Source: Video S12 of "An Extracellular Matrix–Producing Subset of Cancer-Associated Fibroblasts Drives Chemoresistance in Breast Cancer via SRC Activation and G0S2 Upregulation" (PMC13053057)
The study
The authors grow human triple-negative breast cancer cell lines, with or without primary fibroblasts from patients' breast tumours, in a 3D collagen gel inside a microfluidic "tumor-on-chip". They add chemotherapy drugs and film the cells to test whether the fibroblasts affect the cancer cells' response.

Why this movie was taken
It is the co-culture with drug condition for the second cell line, MDA-MB-436, mixed with extracellular matrix-producing myofibroblasts (ECM-myCAFs), in 1 µM paclitaxel. Companion movies show the other conditions, with and without fibroblasts or drug. Cancer cells were pre-stained red (CellTrace); fibroblasts are unstained and seen only in the grey transmitted-light image. Green is a caspase-3/7 reporter that lights up in apoptotic cells. Single panel, 5× objective. The printed clock runs from 0 h to 65 h over 66 frames, about 1 h per frame (the caption says 72 h). 0 h is the start of acquisition. Scale bar 100 µm.

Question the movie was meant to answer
In paclitaxel, what happens over time to the cancer cells and the fibroblasts sharing the gel, and which cells, if any, become apoptotic, and when?

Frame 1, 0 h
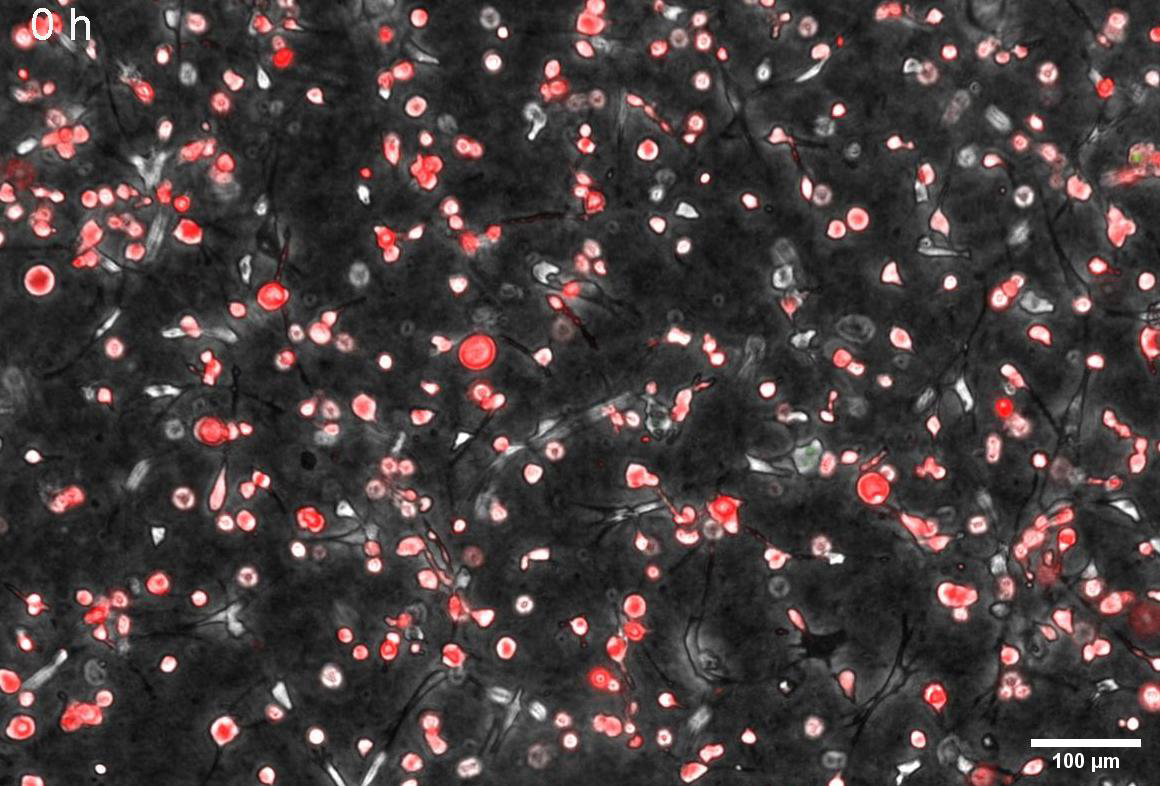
Two human cell populations share a collagen gel: MDA-MB-436 breast cancer cells carrying CellTrace, and unstained ECM-myCAFs. Myofibroblasts normally grip and pull collagen with actomyosin and deposit matrix, and their contacts and secreted factors can alter how tumour cells migrate, divide and survive. Paclitaxel locks microtubules in a stabilised state. In other cells this disrupts the spindle and stalls mitosis, after which a cell may die or slip out of division with abnormal, often multiple nuclei. Because that damage depends largely on passage through mitosis, death should be staggered, and slowly dividing fibroblasts may be spared. The caspase-3/7 reporter will show which cells commit to apoptosis, and when.

At 0 h the culture is largely viable. The cancer cells lie singly or in small clumps and short chains; most are rounded, but some already have pointed ends or thin protrusions, so they have begun to engage the matrix. A few are giants about 30 µm or more across, probably polyploid cells present before much drug action. Many CAFs are spread as spindles with long processes, some touching cancer cells; unstained round cells could be unspread CAFs or poorly labelled cancer cells. Caspase signal is limited to a couple of faint spots, so baseline apoptosis is low.

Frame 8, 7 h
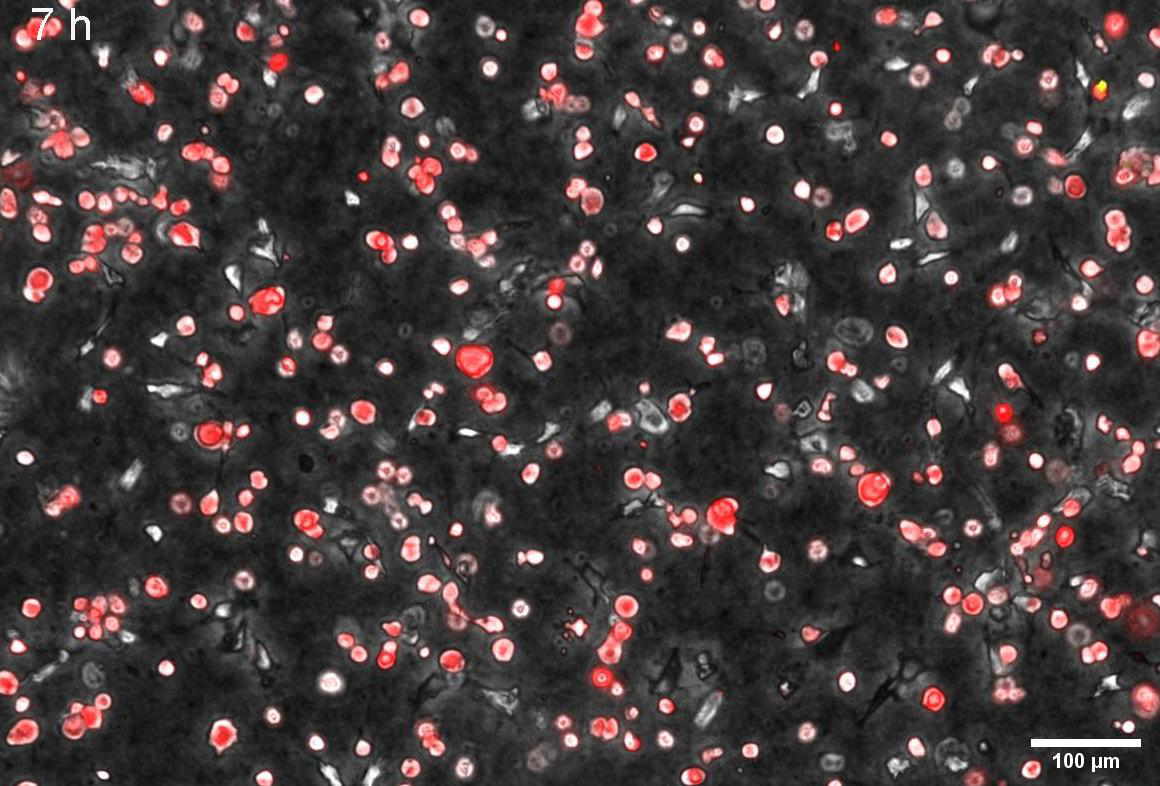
The first effect is on cell shape rather than death. Many pear-shaped or tailed cancer cells pull in their protrusions and round up within 7 h, and many CAFs have shorter, less straight processes, though they keep changing shape and position. Stabilised microtubules can no longer remodel to support long extensions, which probably contributes; entry into mitosis could also round some cancer cells.

The central giant cell stays round at first, deforms by 2 h, is deeply lobed at 3–4 h, then closes into one body again. This fits a failed multipolar division, as paclitaxel can cause, but without a nuclear marker strong cortical contraction is equally possible.

Apoptosis remains rare. One CellTrace-positive cell near the upper right edge turns on caspase-3/7 within 1–2 h and stays on. A few others, at 2–3 h and 6 h, are positive for only an hour or so; one of those at 2 h lacks CellTrace and may be a CAF. Another cancer cell shrinks into a knobbly, star-shaped body without caspase signal, so the reporter may miss some damaged cells.

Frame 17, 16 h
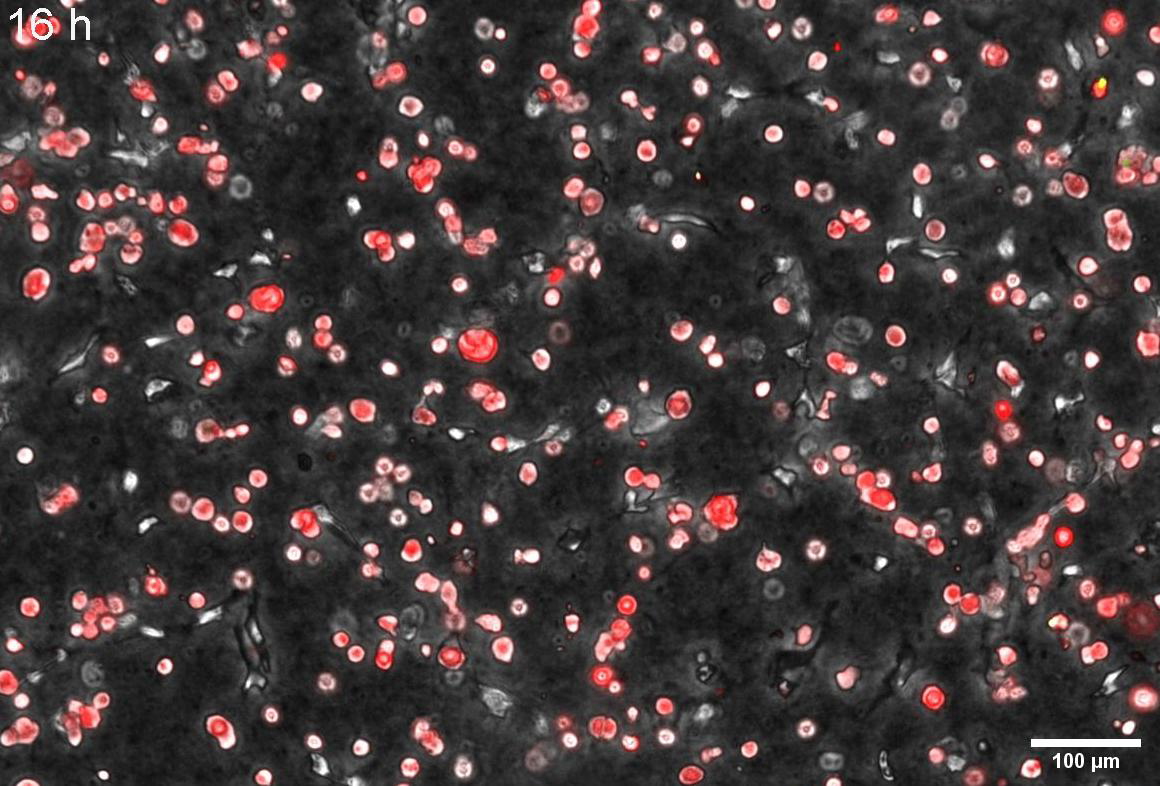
Apoptosis is still sporadic, but one giant cancer cell in the left half of the gel dies quickly. It is intact and caspase-negative at 8 h, shows a first patch of caspase-3/7 signal at 9 h, fills with it by 10 h, and by 12 h is a dim remnant that has lost most of its CellTrace. This suggests membrane rupture soon after caspase activation, so such deaths could be missed in hourly images.

Another giant, right of centre, gives the clearest sign of paclitaxel damage to division. It constricts into two lobes at 11 h, separates into three or four touching CellTrace-positive bodies at 12–15 h, and by 16 h these are joining up again as two broad lobes, all without caspase signal. Splitting several ways and then re-joining is what a failed multipolar division looks like; paclitaxel kills breast cancer cells by this route in other work (PMC10602348). No spindle or nuclear marker confirms it here. The central giant stays caspase-negative and becomes rounder, with internal folds or compartments that could reflect multinucleation. Small caspase spots also appear near the upper centre and right edge.

Several CAFs re-extend long processes, including one touching a cancer cell, and none is clearly caspase-positive. Their earlier shortening was therefore not a lasting collapse, and paclitaxel leaves them able to remodel their shape.

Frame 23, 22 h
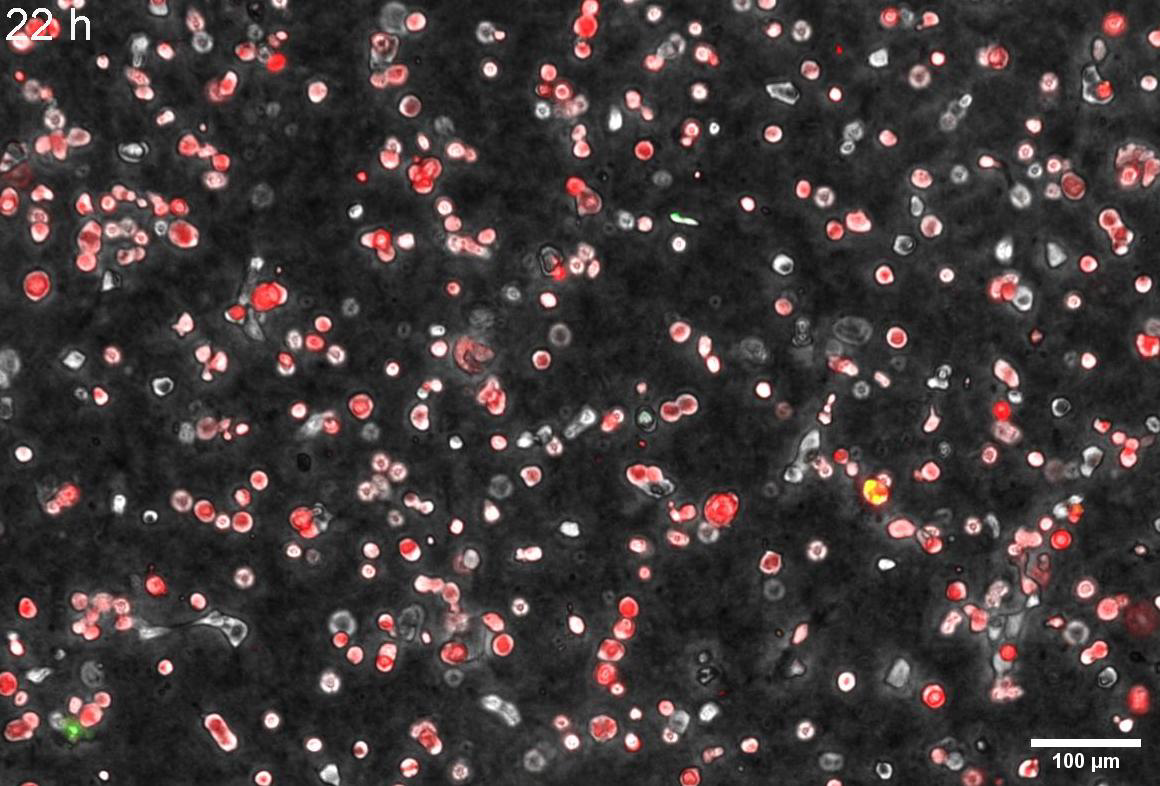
Apoptosis now reaches several cells, the giants among them. The giant right of centre that had split into several bodies closes into one round cell at 17 h and switches on caspase-3/7 in several internal patches at 18 h, so its failed division ends in apoptosis; it is still whole and bright at 22 h. The central giant stays whole until 18 h, is positive in one part at 19 h, and by 22 h is a pale crescent that has lost most of its CellTrace. A smaller cancer cell lights at 20 h and is nearly gone by 22 h. At lower left, a cancer cell in a small clump loses its CellTrace and turns strongly positive at 20 h with separate positive fragments, as in apoptotic blebbing. Another large cancer cell becomes a doublet, possibly by dividing.

One CAF probably dies too: a long spindle collapses to a short rod within an hour, at 18 h, and is clearly caspase-positive by 19 h. A broad CAF also balls up by 21 h, but its tint at 22 h is too faint to call apoptosis.

Between 20 and 22 h many CAFs retract into compact, blocky shapes almost together, mostly without caspase signal. CellTrace dims across the whole field over the same two hours, so a disturbance of the chip is a strong candidate, rather than staggered mitotic failure.

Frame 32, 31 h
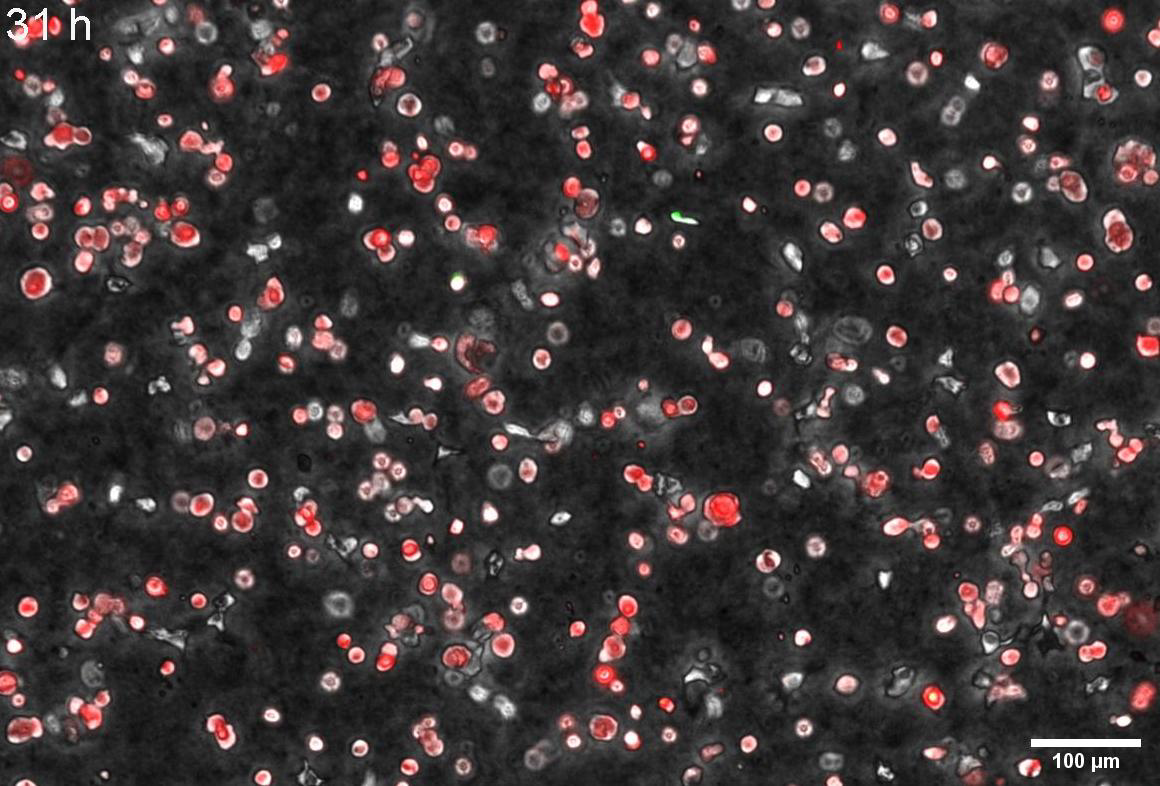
Apoptosis stays scattered, and each cell dies at its own pace. A large cancer cell beside a CAF is intact through 26 h, shows the first trace of caspase-3/7 at 27 h and strong signal mainly on one side at 28 h, and by 29 h is a smaller, caspase-negative body, so contact with a CAF did not save this cell. The re-joined giant right of centre holds its signal until 27 h, when a diffuse cloud of reporter spreads from it, and it is dark by 28 h. Its contents therefore spill out, and loss of signal marks membrane rupture rather than recovery. A small neighbour of the central giant's remnant turns faintly positive at 27–28 h but stays compact. Most cancer cells, including the other giant right of centre, remain caspase-negative.

The CAFs' mass retraction at 22 h was reversible: many regain thin processes by 24 h, become blocky again at 25 h, and are angular or branched by 28–31 h. The broad CAF that balled up follows the same cycle, with a brief tint at 25 h that does not last, so it is probably alive. These synchronous cycles argue against lasting detachment and favour a shared cue acting on living, contractile cells, perhaps a chip disturbance. The small caspase-positive rod persists, but no additional CAF is clearly apoptotic.

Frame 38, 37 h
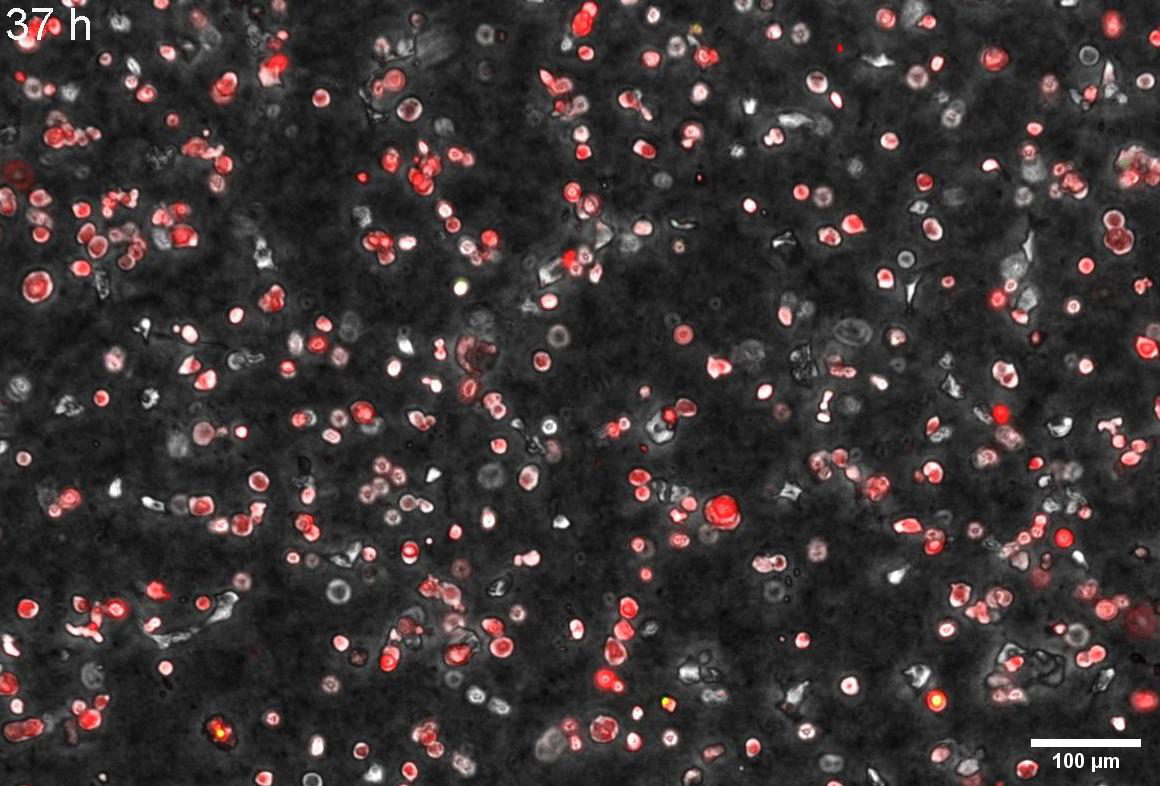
Cancer cells keep dying one at a time. One round, CellTrace-positive cell right of centre shows the whole sequence: it is compact and caspase-negative at 32 h, switches on caspase-3/7 at 33 h, peaks at 34 h with positive fragments beside it, and is a shrunken, almost signal-free remnant by 36 h. The fragments suggest apoptotic blebbing, and the quick loss of signal afterwards fits membrane leakage. An elongated cancer cell near the lower left rounds up, turns positive at 34 h and stays positive, as does a cell at lower right, so the pace still varies. Most cancer cells, including the lobed giant right of centre, remain caspase-negative; paclitaxel has not killed them yet, though they may no longer divide normally.

The caspase-positive rod, probably a dead CAF, fades by 36 h but keeps its shape, so its signal outlasted that of the fast-dying cancer cells by many hours. Other CAFs stay active: several re-extend, including a long curved one at lower left, and none clearly becomes newly apoptotic.

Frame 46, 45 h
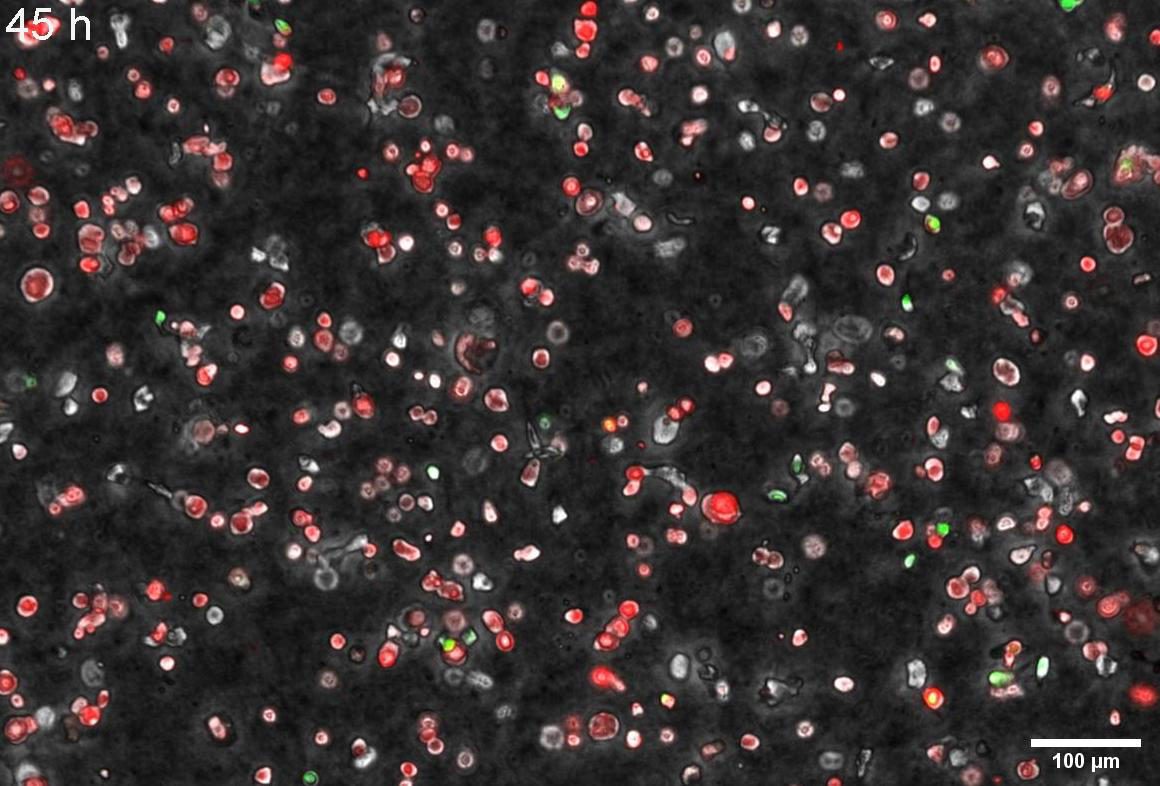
Apoptosis now accelerates and shifts toward the fibroblasts. Only a handful of bodies are caspase-positive until 41 h, but roughly twenty are by 45 h, and most lack CellTrace. Several were recognisable CAFs: a pointed spindle at right shrinks into a small compact body at 41 h and turns positive at 42 h, a second spindle follows by 44 h, and a star-shaped CAF rounds up and lights at 45 h. At lower right, a broad CAF shrinks before positive bodies appear in its place at 42 h. Retraction therefore precedes caspase activation here, perhaps because lost matrix adhesion removes survival signals, although it could equally be an early step of dying. The clustering in time suggests accumulated drug stress or a shared change in the chip. The earlier idea that CAFs are largely spared no longer holds, though some still extend processes.

Most cancer cells, including the lobed giant, remain caspase-negative. The positive one at lower left swells brightly at 41 h and loses its signal by 42 h, probably by membrane rupture.

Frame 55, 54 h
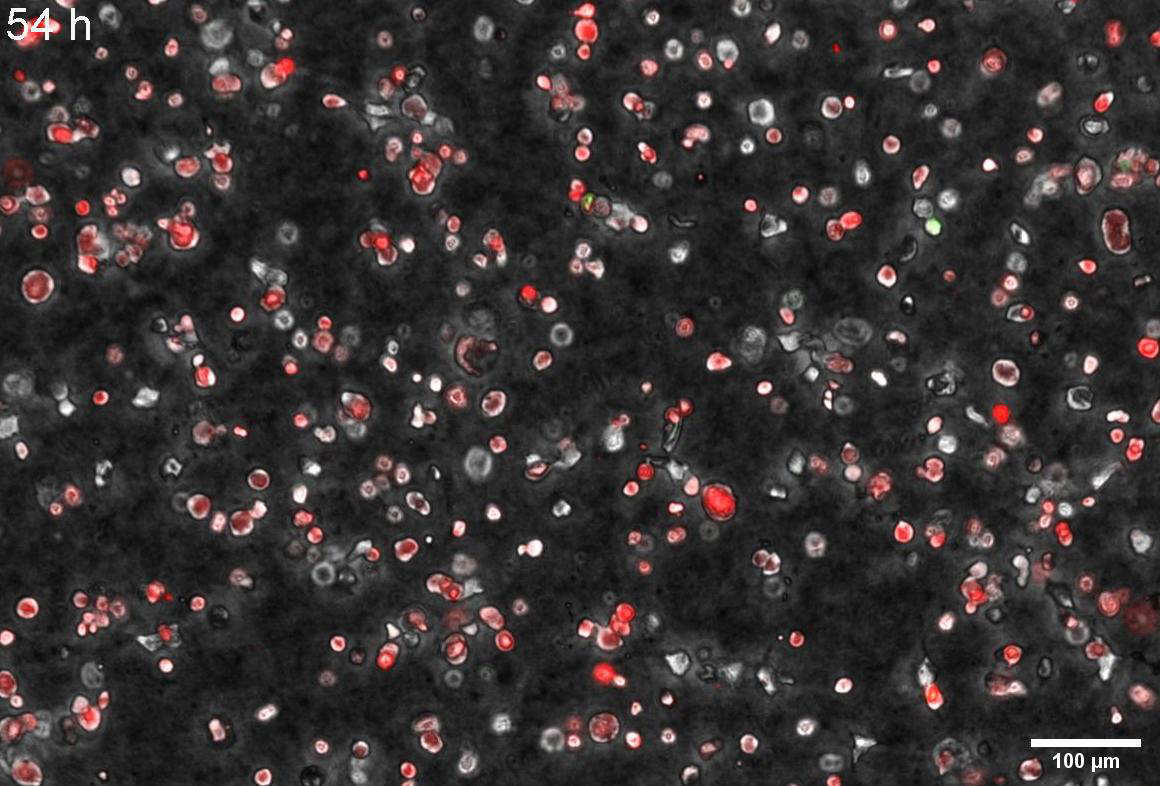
The burst of apoptosis subsides because few new cells enter the caspase-positive state while earlier ones lose their signal. Roughly twenty bodies were positive at 45 h, only a handful remain by 50–52 h, and two or three by 54 h. Loss of signal probably means leaky corpses rather than rescue. An unstained cell, probably a CAF, shows this beside a cancer cell at upper left: it activates caspase-3/7 by 46 h, swells while bright through 51 h, fades at 52 h and is a pale remnant at 54 h. Its CellTrace-positive neighbour stays negative. The caspase-positive cancer cell at lower right keeps its signal until at least 52 h.

A mixed CAF population persists: some cells still have angular processes, so the burst did not eliminate them. Most cancer cells also remain caspase-negative, including the large one right of centre. At upper right, a two-lobed CellTrace-positive body becomes one elongated cell by 54 h, perhaps by failed cytokinesis or fusion, although overlap is possible.

